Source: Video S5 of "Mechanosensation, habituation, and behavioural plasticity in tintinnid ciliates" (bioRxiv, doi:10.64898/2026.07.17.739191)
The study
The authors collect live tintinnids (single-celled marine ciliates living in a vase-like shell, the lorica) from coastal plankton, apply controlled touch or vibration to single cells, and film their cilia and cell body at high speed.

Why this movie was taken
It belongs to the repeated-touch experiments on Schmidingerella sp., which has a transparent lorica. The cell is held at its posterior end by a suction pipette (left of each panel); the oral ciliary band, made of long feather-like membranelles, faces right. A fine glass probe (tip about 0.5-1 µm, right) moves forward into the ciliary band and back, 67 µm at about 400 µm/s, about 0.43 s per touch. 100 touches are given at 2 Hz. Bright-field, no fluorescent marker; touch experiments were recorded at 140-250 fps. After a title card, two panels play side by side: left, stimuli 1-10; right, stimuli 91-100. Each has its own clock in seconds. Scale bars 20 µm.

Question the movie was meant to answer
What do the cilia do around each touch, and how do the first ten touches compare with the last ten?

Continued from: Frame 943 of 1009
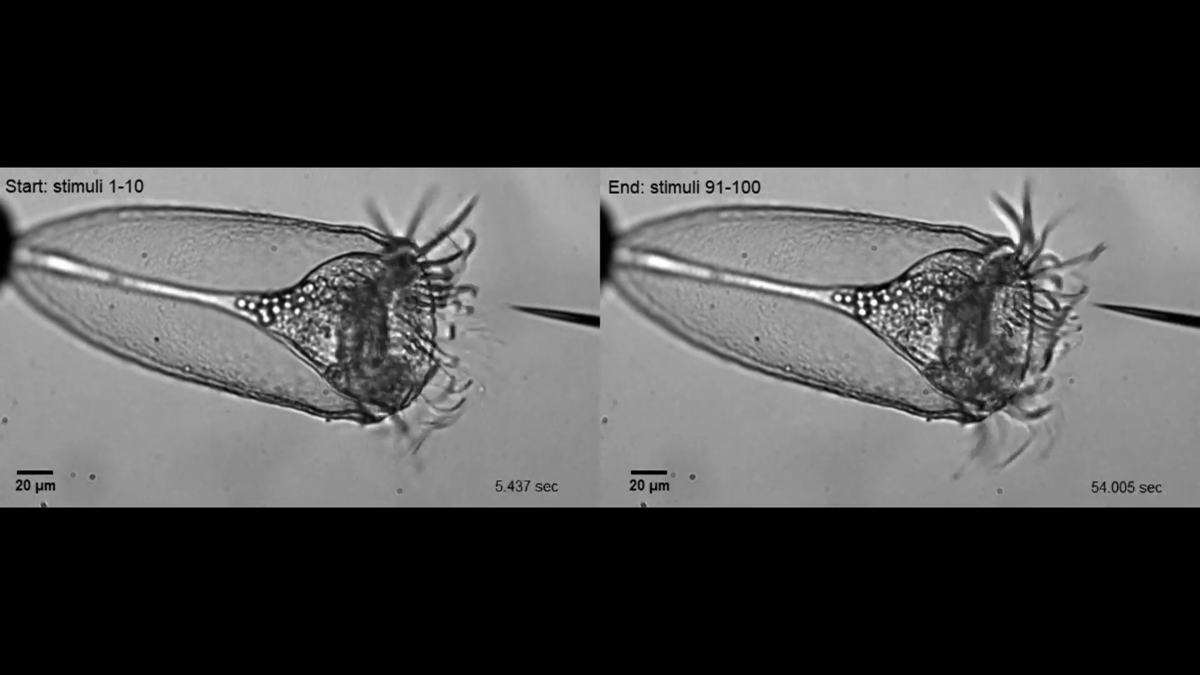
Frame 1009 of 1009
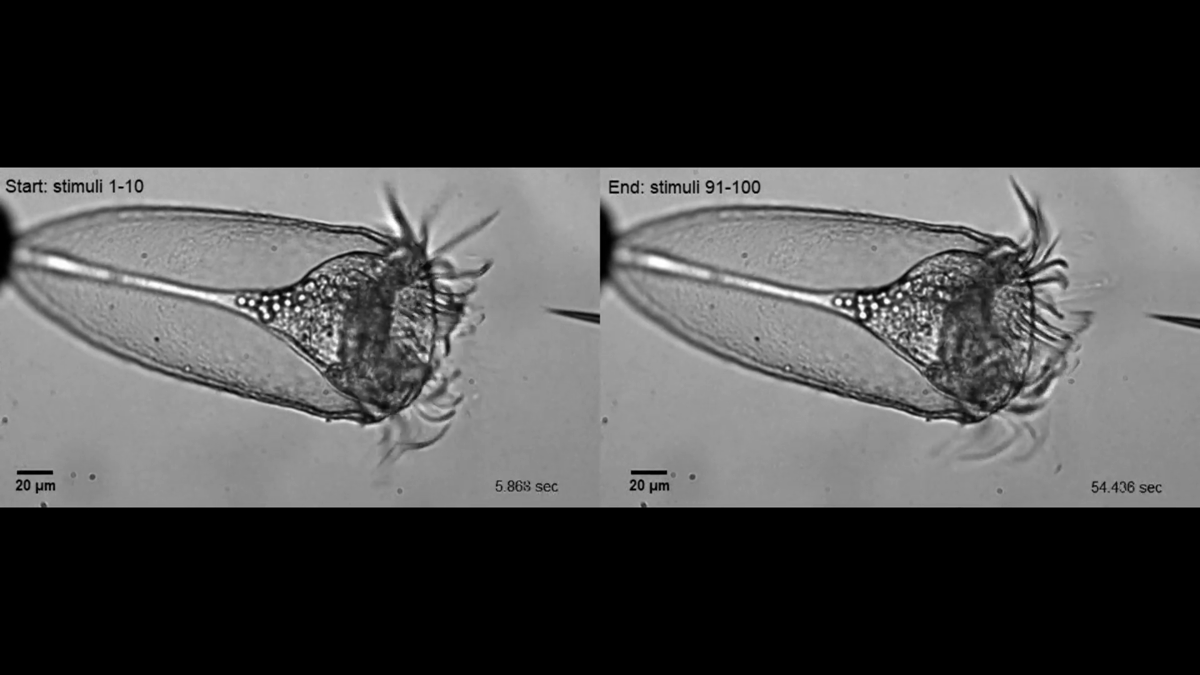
The early cell answers its tenth touch late and briefly, while the late cell beats straight through its hundredth. The early band keeps ordinary beating with the probe deep until about 5.60 s, nearly 0.2 s after the probe reached the outer tips. It then loses its 36 Hz rhythm on both sides of the mouth for only about 0.15 s, recovering near 5.76 s. Poses at 5.692 and 5.713 s match, as do 5.706 and 5.727 s, each pair 21 ms apart, which is one cycle near 47 Hz. The band is therefore beating faster, not pausing, and without the deep curling of the second touch.

The late band repeats its 28 ms cycle throughout touch 100, with the same pose probe-deep (54.153 s) and probe-withdrawn (54.295, 54.436 s), five ordinary cycles apart.

Across the movie, all ten early touches switched the beat, with reactions shrinking from about 0.5 s to 0.15-0.4 s and starting later; only four of the last ten did (91, 95, 96, 99). Normal beating, equal probe depth and intact stalks argue against damage or missed contact and favour a raised threshold for sensing or calcium signalling. Proving habituation would need recovery after rest or a response to a different stimulus.

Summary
The *Schmidingerella* cell stays anchored in its lorica by a long posterior stalk and beats the membranelles at its mouth, the organelles that drive swimming and feeding. Undisturbed, the band beats near 36 Hz in both series. A touch that works breaks this rhythm on both sides of the mouth almost at once and replaces it with a faster beat, near 47 Hz where it is regular, often with curled membranelles. This is probably ciliary reversal: in a companion film labelled as reversal, the beat also rises from 36 to about 50 Hz. In Paramecium, depolarisation lets calcium into the cilia and reverses them (PMC9946239); a related pathway probably acts here, but no calcium, voltage or flow was measured.

All ten early touches switch the beat. The first three reactions last 0.45-0.5 s and nearly fill the interval between touches; later ones last about 0.15-0.4 s. Only touches 91, 95, 96 and 99 of the last ten do so, for 0.2-0.4 s, plus a lapse of about 90 ms as the probe leaves after touch 93. The body shifts back by at most about 4 µm and the stalk stays extended, so the response is ciliary, without withdrawal.

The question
Answered for this cell. Around an effective touch the membranelles leave their 36 Hz beat, speed up, and return to it after the probe has gone (frames 262, 289, 460). The response declines between the first and last ten touches, from ten in ten to four in ten, despite similar probe depth (frames 316, 820, 943, 1009). When late reactions occur, they last about as long as the later early ones, so what falls most is the chance of reacting. Decline already shows within the first ten touches as shorter, later reactions, though touch nine is longer again. Ordinary beating returns every time, which argues against exhausted motors. The movie cannot separate habituation from channel inactivation or incomplete calcium recovery, and it shows one cell. Stroke direction cannot be read directly.

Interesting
First, the reaction starts later as touches accumulate. It begins as the probe meets the outermost membranelle tips at touches one and two, but about 0.09-0.19 s later at touches seven, eight and ten, and 0.09-0.16 s later in the late reactions. The cell may need a deeper push to reach threshold. I am fairly confident of the delay, less of the cause. Test: vary touch depth and speed before and after the series, and look for recovery after rest.

Second, the body moves back 1.2-3.2 µm when the beat switches but at most about 0.8 µm when it does not, with equal probe depth. Reversed ciliary thrust, more than the probe, probably pushes the cell into its shell, while the contractile stalk stays long. That could let the cell back off without giving up its feeding posture. Moderate confidence. Test: track flow with beads and compare body shift with stroke direction.

Third, both sides of the mouth switch within one 14 ms step, but recovery is sometimes staggered: after touch three the side farther from the probe resumes about 60 ms earlier. Onset may follow a membrane-wide voltage change, and recovery local calcium clearance; Paramecium's cilia also revert group by group (PMC9946239). Low to moderate confidence. Test: map onset and recovery around the band at full frame rate with calcium imaging.

